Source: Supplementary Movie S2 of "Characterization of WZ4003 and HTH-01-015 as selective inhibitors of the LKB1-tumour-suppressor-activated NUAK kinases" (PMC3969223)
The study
The authors test small-molecule compounds against NUAK1 and NUAK2, protein kinases activated by the tumour suppressor LKB1, and use the compounds and loss of NUAK1 to examine cell migration, proliferation and invasion.

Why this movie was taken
It belongs to the 2D wound-healing experiments on mouse embryonic fibroblasts (MEFs) and concerns NUAK1-knockout MEFs given NUAK1 back by retroviral overexpression. To compare MEFs in one video, equal numbers were loaded into the left and right chambers of one insert; after overnight incubation the insert was removed, leaving a nominal 500 µm cell-free gap. The frames carry no labels: which population is on which side is not stated, nor whether the comparison cells are untreated knockout or wild-type. Greyscale transmitted-light images, apparently phase contrast, with no fluorescent marker. Images were taken every 2 min over 15–20 h; the file repeats frames (about 425 distinct of 1699). No clock or scale bar.

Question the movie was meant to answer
Does putting NUAK1 back into NUAK1-knockout MEFs affect how they move into the gap?

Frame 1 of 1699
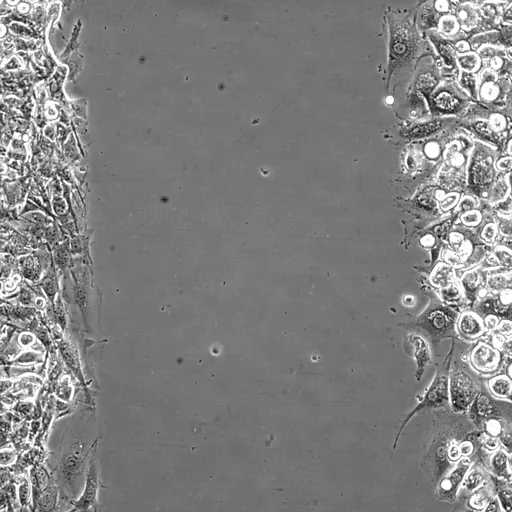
Two populations of mouse embryonic fibroblasts face each other across bare substrate, freed to move now that the insert is gone. A fibroblast at such an edge normally extends an actin-driven lamellipodium into open space, anchors it through integrin adhesions, and uses myosin II to pull its body forward and release its rear. From other work, NUAK1 phosphorylates MYPT1, restraining the myosin phosphatase and so favouring myosin contractility and detachment. Restoring NUAK1 could therefore alter adhesion turnover and traction, though the direction is hard to predict; the movie tests it by letting both populations invade the same gap.

At this point migration has barely begun: the gap holds no spread cells. The left population is densely packed, and many of its edge cells are elongated along a nearly straight border, probably still shaped by the insert wall. The right population has larger, flatter edge cells, a ragged margin with fine strands that may be retraction fibres or adhesion remnants, and one cell with a long, thin process reaching toward the gap. Many phase-bright, rounded cells there are poorly spread, dividing or dying; one frame cannot say which. The populations thus start unequal in packing and spreading, and neither can be assigned a genotype.

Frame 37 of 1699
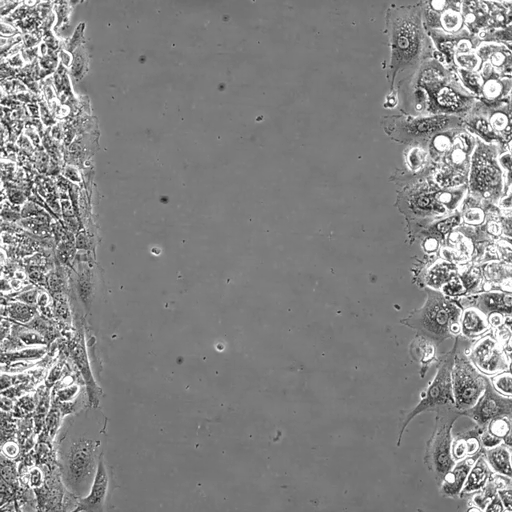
Both edges are switching from confinement to protrusion, but their cells are not yet translocating. Over roughly 24 min (about twelve images), several right-hand edge cells push thin, broad lamellae out over and between the fine strands that fringed the margin. One polygonal cell fans out toward the gap while its nucleus stays put, once the small shift of the whole field is discounted. This is probably Rac- and Arp2/3-driven actin assembly outpacing traction on the cell body. The cell with the long process barely changes, so that extension is not yet leading migration.

The left population advances a thin, fairly continuous fringe along its border, without single cells breaking away.

Some phase-bright cells on the right flatten and lose their halo, so at least part of that rounding was incomplete spreading. One small, round body that lay beside the margin slides back over the polygonal cell and onto the sheet late in the interval, still unspread, so it is loose and carried passively. Neither side has a clear lead yet, so the NUAK1 question stays open.

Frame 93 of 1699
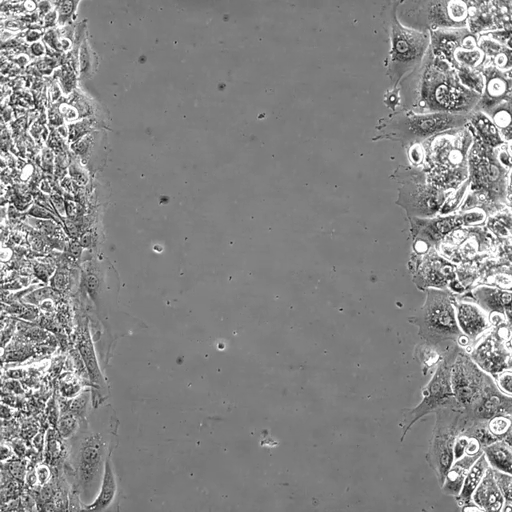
The left population is the first to move cell bodies rather than only extend lamellae. Over about 37 min, the large flat cell and its spindle-shaped neighbour low on that edge shift toward the gap by more than the small drift of the field, and a nucleus near mid-edge follows. Ahead of them the fringe breaks into separate, very thin lamellae, one reaching well beyond its neighbours. Protrusion is probably now coupled to adhesion and myosin-driven traction, although pressure from the crowded cells behind could also help.

The right population mostly remodels in place. One elongated cell sends a ragged lamella farther out, but the polygonal cell's pointed front pulls back while its nucleus barely moves, so its earlier fanning did not hold. The long process also shortens slightly. Some rounded cells behind elongate or flatten, consistent with continued spreading.

This slight left-hand lead cannot be credited to NUAK1: packing and spreading differ, and the genotypes are unlabelled.

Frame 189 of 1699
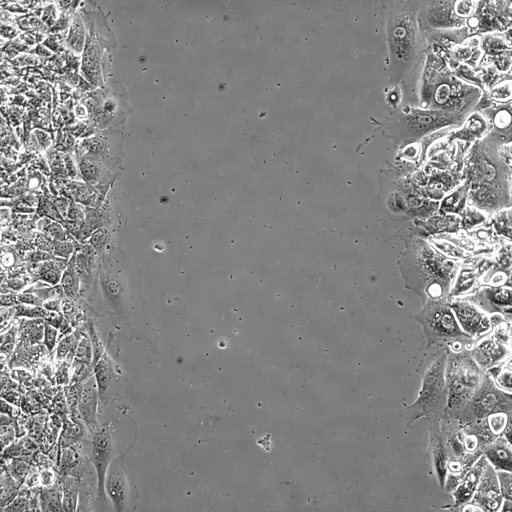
The left population has turned its early lead into a broad, collective advance. Over about 64 min, nuclei move into the gap at several places along that edge, and the mid-edge one travels several times farther than the nearly stationary debris. Flat lamellae precede them, while cell bodies behind remain closely associated. This fits repeated protrusion, adhesion and contraction, with contact inhibition of locomotion, and perhaps crowding, biasing cells outward.

The right population still gains little ground. The long process retracts and the polygonal cell's nucleus hardly moves, but one cell below mid-edge spreads a wide lamella and a dark, rounded bulge emerges above it. Behind them, several rounded cells flatten or elongate, so spreading is still under way.

One phase-bright round cell leaves the right margin, then returns lower down, still rounded. This is probably loose or tethered drifting, not crawling. The lead is clearer, but still has no genotype attached.

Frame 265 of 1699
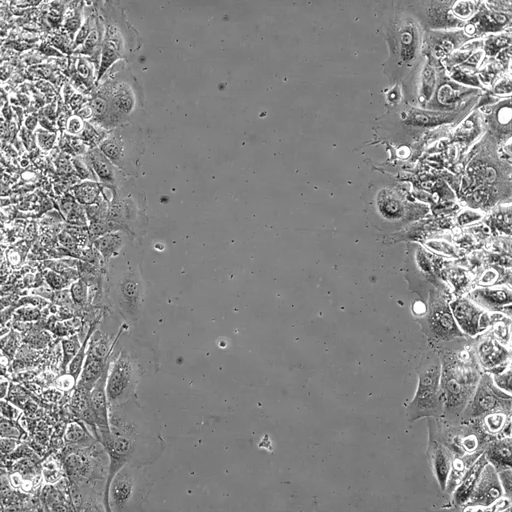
The left population keeps invading as a loosely joined front: over about 50 min, edge nuclei at several levels move farther into the gap while the debris stays put, so this is true translocation. Very thin lamellae still lead, and two lower-edge cells remain stretched along the border, probably because neighbours or slow rear release hold them. Two cells just behind that edge, one high and one low, round up in the last few minutes, which could be mitotic entry but could also be detachment.

The right population now has its first clear mover. The dark bulge above mid-edge was the front of a cell whose nucleus lay behind; that nucleus travels into the bulge, mostly early in the interval, then slows as a thin lamella surrounds it. Its displacement at least matches that of the left mid-edge nucleus, so cells here can translocate, but few do. The broad lamella below retracts slightly, suggesting weak adhesion or unsteady polarity. The nearby round cell shifts outward without spreading, probably passively.

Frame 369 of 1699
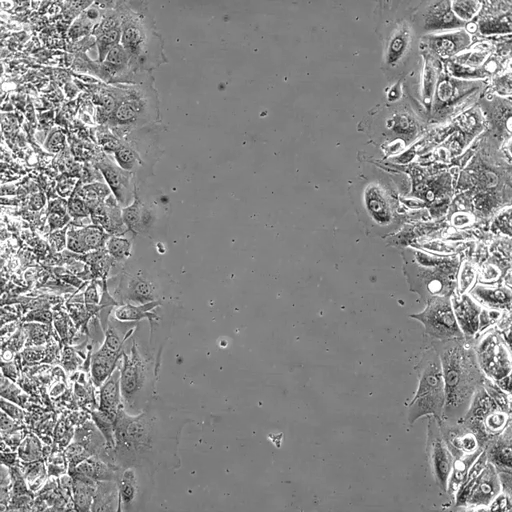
The left population keeps its edge moving as a sheet and now starts dividing just behind it. Over about 70 min, most leading nuclei advance behind thin lamellae. The two cells that had rounded up behind the edge each split into a bright pair, about 25 and 35 min in, and flatten back into the crowd by the end, settling mitosis over detachment; proliferation can therefore feed the sheet while the leaders keep crawling. A spindle-shaped cell emerges late through the mid-edge with a forked front, thicker and less spread than its neighbours. It has probably squeezed between them, so cells behind the front also supply the advance. Lower down, the cell stretched along the border shortens, consistent with myosin-driven release of its long tail.

The right population is starting to recruit more movers. The first mover creeps onward, its body becoming oval and thicker inside a thin lamella. Above it, the elongated cell with the ragged lamella pulls in its rear early, completing a protrusion-to-retraction cycle. The topmost edge cell advances modestly. Elsewhere a pointed process and a broad lamella extend without comparable nuclear movement. The round cell drifts back over the margin, still unspread. The right-side deficit thus partly reflects how few cells move, not an inability to migrate.

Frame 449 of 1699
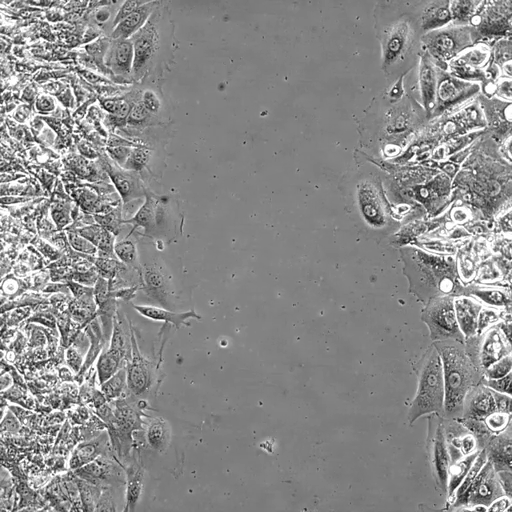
The left population now shows two ways of moving: a connected front and a cell that breaks ahead of it. Over about 53 min, the forked spindle cell overtakes its neighbours, advancing fastest in the first half and drawing its rear almost clear of the edge. Its narrow shape suggests strong polarity and rear contraction, with less spreading to slow it. The flatter edge cells also translocate. Near mid-edge, one sends a broad lamella past stationary debris while a clear space opens behind its body. Active pulling therefore probably contributes here, because pressure from behind alone would not readily open that space. The lowest flat cell's nucleus also moves outward, mostly early.

The right population's recruitment has stalled. Its first mover gains only slightly, the polygonal cell's pointed process retracts, and the broad lamella below mid-edge yields no clear nuclear advance. Protrusions there still rarely become sustained migration. The left lead widens, but without labels it cannot be assigned to NUAK1.

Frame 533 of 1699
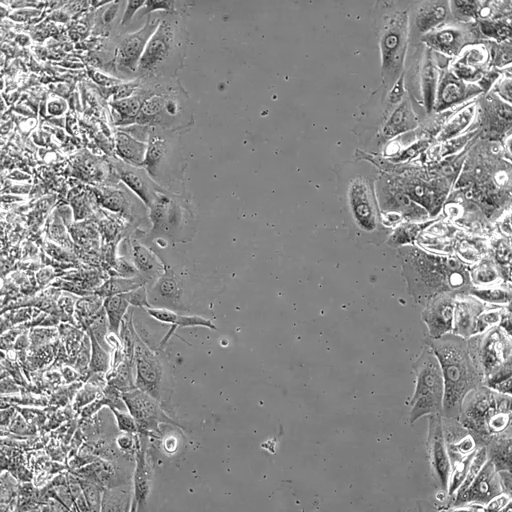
The left population keeps its front advancing, and its flat cells are now gaining on the spindle-shaped leader. Over about 56 min, flat-cell nuclei along the upper and middle edge move outward behind lamellae, while a neighbour behind stretches toward the space opened earlier, so followers are being drawn along. The leader resolves its fork into one tapered front with a side branch, but its cell body gains less than its tip, suggesting that protrusion now outpaces traction or rear release.

The lowest flat cell, already drawn into a dome with little lamella, rounds up abruptly within the last few minutes. Mitotic entry is likely, though detachment is possible; either would pause its migration. A cell behind the edge also rounds into a smooth, phase-bright body at about 20 min, holds that for roughly 20 min, then stretches within a few minutes into two irregular bright lobes lying end to end. Its timing and shape fit a division, though a contracting, blebbing single cell is not excluded.

The right population's first mover resumes slow, steady progress, keeping its compact oval body. Its neighbours mostly reshape without sustained nuclear advance, so recruitment remains limiting.

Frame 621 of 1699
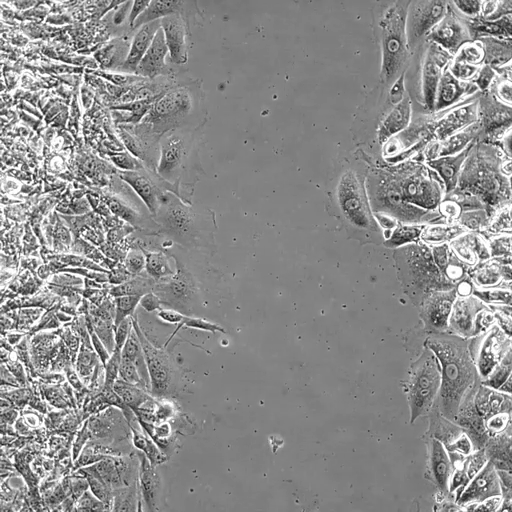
The left population is now adding cells at its front as well as moving them. The lowest edge cell briefly re-flattens with a ruffled rim, then draws back toward its neighbours, rounds again and, about 45 min into this roughly 60 min interval, splits into two bright daughters that begin to re-spread with ruffled margins. That settles mitosis over detachment. Near the top of the same edge, a spindle-shaped cell rounds, stays round for roughly 15 to 20 min, then yields two flattening cells. Mitotic cells normally dismantle most focal adhesions and stiffen their cortex, so division pauses migration briefly. These divisions cannot explain the lead, but proliferation could help fill the gap. The two bright lobes behind the edge flatten into two bodies joined end to end, probably daughters, so that cell was not dying.

Flat-cell nuclei keep advancing, and one mid-edge lamella nearly reaches the level of the slow spindle leader's tip.

On the right, the first mover gains steadily, and the broad flat cell behind it now follows modestly, a hint of renewed recruitment.

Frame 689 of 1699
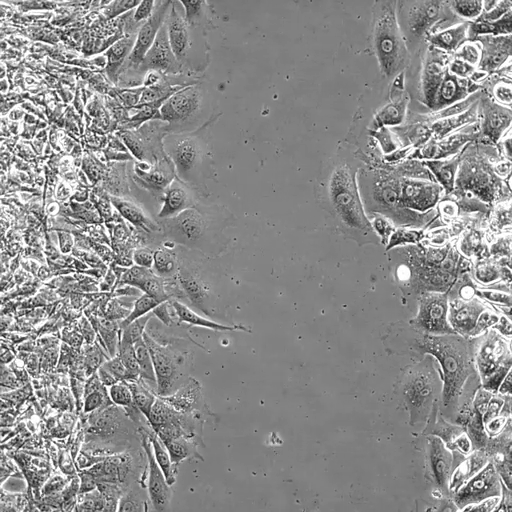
The left population is now supplying its front from behind. Over about 45 min, a spindle-shaped cell just behind mid-edge pulls in its rear, shortens into a triangular body and carries its nucleus outward, mostly in the first half, after which it slows. The cell behind it follows, leaving a thin tail with a phase-bright swelling. This probably reflects myosin-driven rear retraction into space opened by the flat leaders, which also keep advancing. The narrow leader elongates its front and loses its side branch late, while a fine strand remains nearby, probably a retraction fibre. The two daughters at the lower edge flatten quickly and protrude again, so division cost that edge little time.

The right population's first mover gains about as much as a typical left edge nucleus, but its broad neighbour follows only slightly. A cell lower down spreads a wide new lamella without moving its nucleus. One round cell shifts outward in a mid-interval burst without spreading, probably passively. Few right-hand cells yet convert protrusion into travel.

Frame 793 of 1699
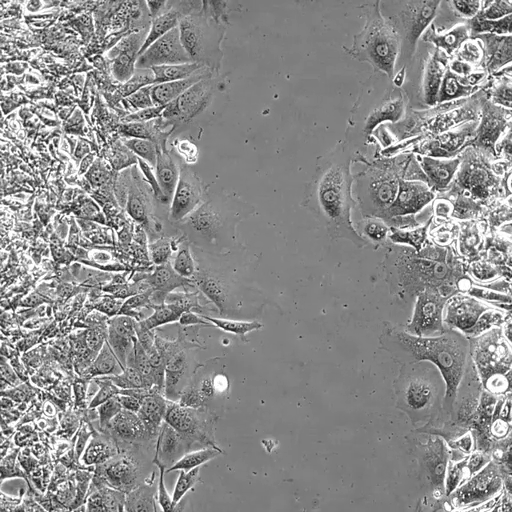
The left population keeps advancing while one of its leaders temporarily drops out. Over about 70 min, most flat-cell nuclei gain ground, but an upper mid-edge leader pulls in its lamella within roughly 10 min, then becomes round and phase-bright, leaving fine, probably retraction, fibres. It ends irregular and lobed, so it is probably dividing, though blebbing or detachment remains possible. The narrow leader's body catches up with its slow tip as its tail shortens, so rear release is no longer holding it back. Lower down, a spindle cell repolarizes outward.

On the right, the first mover still advances about as far as many left edge nuclei, but its broad neighbour contributes little. The topmost cell fans a ragged lamella into the gap, mainly late, while its nucleus moves only modestly.

One round right-hand cell wanders erratically across to the left margin without spreading. This confirms passive drifting, so its crossing should not count as migration.

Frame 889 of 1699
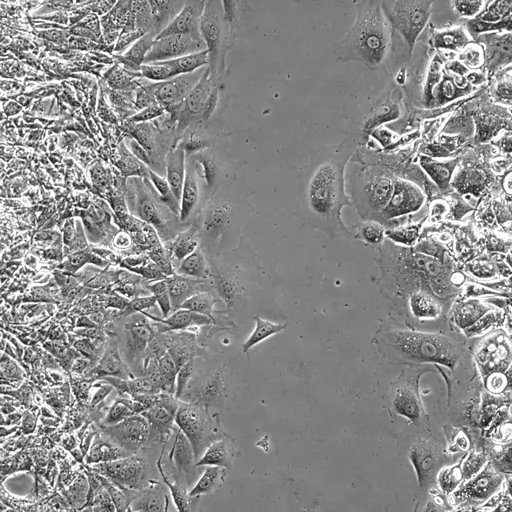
The left population's narrow leader now severs from the sheet. About 6 to 8 min into this roughly 64 min interval, its tail snaps in between one image and the next, its body shortens to a compact, angular shape, and the spindle cell behind it recoils in the same step. The two were therefore probably joined under shared tension, which contraction or a failing rear adhesion released. A fine strand still trails between them for roughly 30 min more, while the leader only creeps on, so losing the main tether did not produce a sustained sprint. The cell behind stays put and contracts into a small, phase-bright body.

The lobed leader near upper mid-edge becomes two flattening cells by about 20 min, settling mitosis over blebbing or detachment. Flat mid-edge nuclei and the lower spindle cells keep advancing.

On the right, recruitment resumes lower down: the cell that had only spread a wide lamella swings its body into it, leaving a thin trailing tail, and the cell below also moves outward. The first mover and topmost cell gain modestly, but the polygonal cell contracts in place.

The drifting round cell slides down the left margin and out of view, still unspread.

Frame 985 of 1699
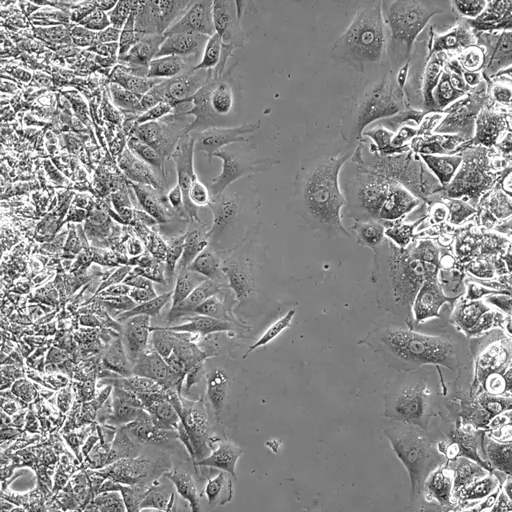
The left population turns its latest division into forward movement: the two cells spread at upper mid-edge, probably that division's daughters, polarize outward with fan-like lamellae. Over about 64 min their bodies gain more ground than most flat edge nuclei, so mitosis cost this front only a short delay. A spindle cell just behind them thickens, then contracts into a phase-bright teardrop in the last 15 to 20 min, still holding a long process; mitotic entry is likely, but rear contraction or detachment is possible. The separated leader re-elongates within about 10 min, then creeps on slowly, so it still protrudes and keeps its polarity without the sheet.

On the right, protrusion again outpaces travel. The first mover flattens abruptly near the end, widening its front while its nucleus barely advances, probably as spreading replaces its compact, contractile form. The elongated upper cell and the lowest edge cell also broaden. The lower recruit moves modestly, still trailing a thin fibre, probably from slow rear release, while the contracted polygonal cell re-spreads in place.

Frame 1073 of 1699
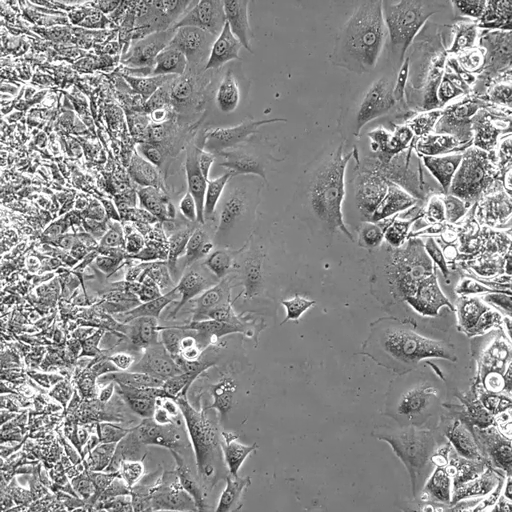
The left population is in a cluster of divisions while its edge keeps moving. The phase-bright teardrop cell splits within about 20 min, and its daughters become spindles by about 40 min, settling mitosis over detachment. Two cells farther down round up in the same early period and become bright pairs later; they have yet to spread. Two more cells behind the edge, one high and one low, contract and turn phase-bright toward the end. Most of this activity lies just behind the leaders, so it adds cells without stopping the front, where several nuclei advance modestly and one earlier daughter sends a long process into the gap.

The separated leader moves on, but late in these roughly 60 min its spindle body shortens into a compact star with several processes. It probably released its rear and lost its single front-rear axis, perhaps before choosing a new direction.

On the right, the first mover's nucleus slips back slightly as its front withdraws, so its earlier flattening did not hold. The lower recruit edges outward with a ruffled lamella while its trailing fibre shortens, consistent with rear release. Most other right-edge nuclei barely move.

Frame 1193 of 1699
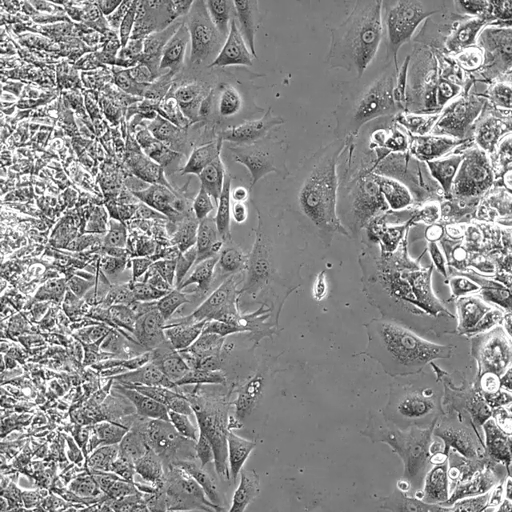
The left population is now dividing at its leading edge as well as behind it. A flat mid-edge leader narrows from about 40 min, rounds by about 65 min and ends this roughly 80 min interval as two bright daughters beside the gap, so its own travel is paused while it divides. Both earlier bright pairs flatten into spindles or thin cells within about 25 to 35 min. The two cells that had contracted behind the edge also divide, at about 20 to 25 min: the lower pair blebs strongly, then flattens into two cells; the upper pair is less clear and leaves one bright sphere until late. Blebbing here thus accompanied division, not death. Lower down, a vacuolated flat cell advances several times farther than the modestly moving nuclei around it, so crawling still drives much of the gain.

The separated leader holds its star shape, then moves farther out and along the gap, mostly in the second half, becoming a narrow, phase-bright body aligned with the gap. This supports repolarization, though early mitotic rounding is possible.

On the right, the first mover more than recovers its earlier slip: its nucleus advances clearly behind a broad lamella. Its neighbours, including the lower recruit, scarcely translocate, so recruitment still limits that side.

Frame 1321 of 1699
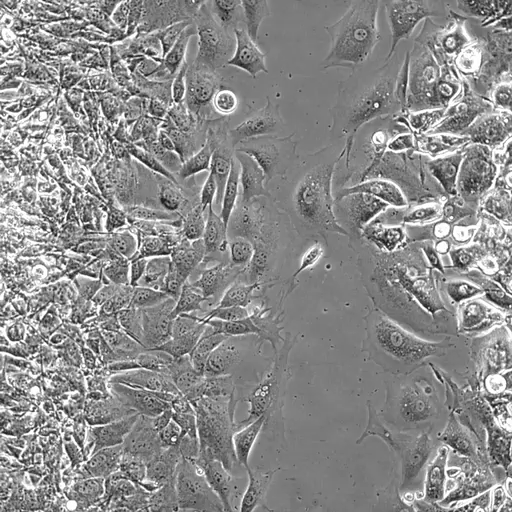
The left population keeps cycling between migration and division. The bright daughters at mid-edge flatten within about 15 min, and the wide-spread cells there now push lamellae very close to those of the right-hand first mover. Another upper edge cell draws in by about 50 min and ends this roughly 85 min interval as a smooth, bright sphere, probably in mitosis. Its travel pauses while the vacuolated cell and its lower neighbours continue outward behind a long thin lamella.

The separated leader's narrow body was not mitotic rounding: it stays undivided, shortens again into a compact, many-pronged body within about 12 min, moves along the gap, and by about 35 min re-elongates into a slow spindle with a long process pointing back toward the left sheet. Without neighbours to bias it, it keeps losing and rebuilding its axis, and its path no longer contributes much to crossing.

On the right, the first mover gains little, while a cell behind it stretches a tapered front toward it. The lower recruit's nucleus edges outward, but the lowest fan-like lamella collapses into a forked process, another protrusion that did not hold.

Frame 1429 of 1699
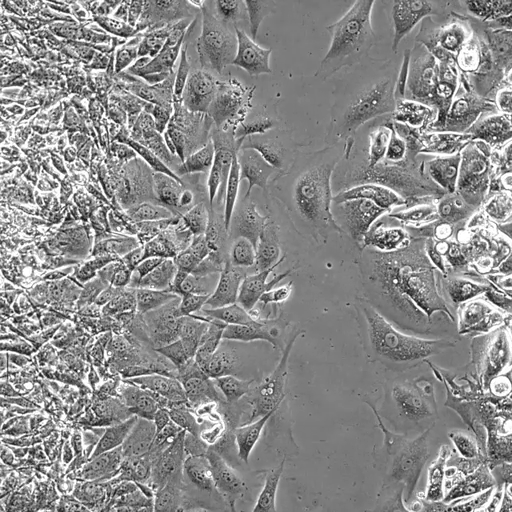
The left population regains its lost leader. Over about 72 min, the separated spindle cell follows its backward-pointing process to the mid-edge, touches the sheet by about 45 min and ends as a compact, many-pronged body among edge cells. That process was therefore its new front; random repolarization or traction on a retained strand could explain the return.

The bright sphere higher up elongates into two lobes within about 6 min, as a dividing cell would, but within minutes the lobe facing the gap breaks into dark fragments while the other settles and flattens by about 40 min. This probably was a division in which one daughter, or a large blebbing portion, was lost and the other survived. Behind the lower edge, a flat cell contracts, is round by about 40 min and, near 70 min, constricts into two bright lobes of similar size: a normal division, already blebbing as it ends.

The lowest spindle cell advances, and the vacuolated cell extends a pointed process.

On the right, the first mover stalls close to the opposing lamellae, perhaps through contact inhibition. The lower recruit gains slightly, while the topmost cell narrows without clear progress.

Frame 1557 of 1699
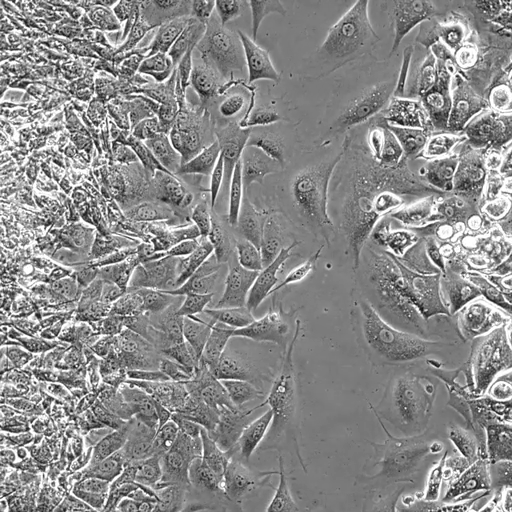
The left population still carries most of the crossing: over about 85 min, the vacuolated cell, its lowest spindle neighbour and the uppermost edge cell gain modest ground. The returned leader repolarizes within about 25 min, drawing its prongs into a spindle that points back into the gap, its rear now against the sheet. Contact with neighbours has probably restored an outward bias. The lobed pair behind the lower edge flattens within about 25 to 40 min into two adjacent spread cells, completing that division. Higher up, the cell left beside the fragments contracts from a flat sheet into a distinct, domed oval body, and the fragments draw into a cord around it. It remains whole, so it is more likely a surviving cell pulling in than a dying one.

On the right, the tapered cell behind the first mover pulls in its front and becomes compact and phase-bright late, within about 15 min, suggesting contraction or lost adhesion. Deeper in, a few round bright bodies become a cluster of unequal bright spheres, which suggests blebbing or dying cells more than division. The first mover remains almost stalled, the lower recruit barely advances, and the lowest cell re-spreads without much travel. Lagging translocation remains the right-side limit.

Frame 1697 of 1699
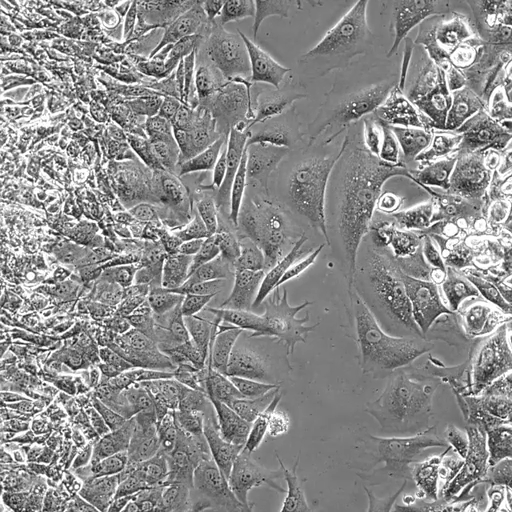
The left population loses one of its leaders as the recording ends. About 45 to 55 min into this roughly 90 min interval, the vacuolated cell withdraws its long processes and collapses within about 8 min into a phase-bright, heavily blebbed mass beside a spindle neighbour, still unresolved about 40 min later. Apoptosis is likely, with ROCK-driven contraction producing the blebs; cells that divided here blebbed more briefly, but division is not excluded. Above it, a mid-edge cell fans a spiky lamella into the gap, while the returned leader thins alongside a neighbour and gains little ground.

Higher up, the domed oval body flattens within about 8 min into a spread cell, and the cord of fragments beside it shortens. The simplest reading is one surviving cell that re-adhered.

On the right, the lower recruit now advances clearly and the first mover modestly. The broad cell behind withdraws its rear, leaving clear space around the tapered cell, which is now round.

The gap remains open. It is nearly bridged from mid-edge upward, but about a fifth of its starting width stays clear below. The left population invaded more, but unequal starting density and missing labels prevent attributing that to NUAK1.

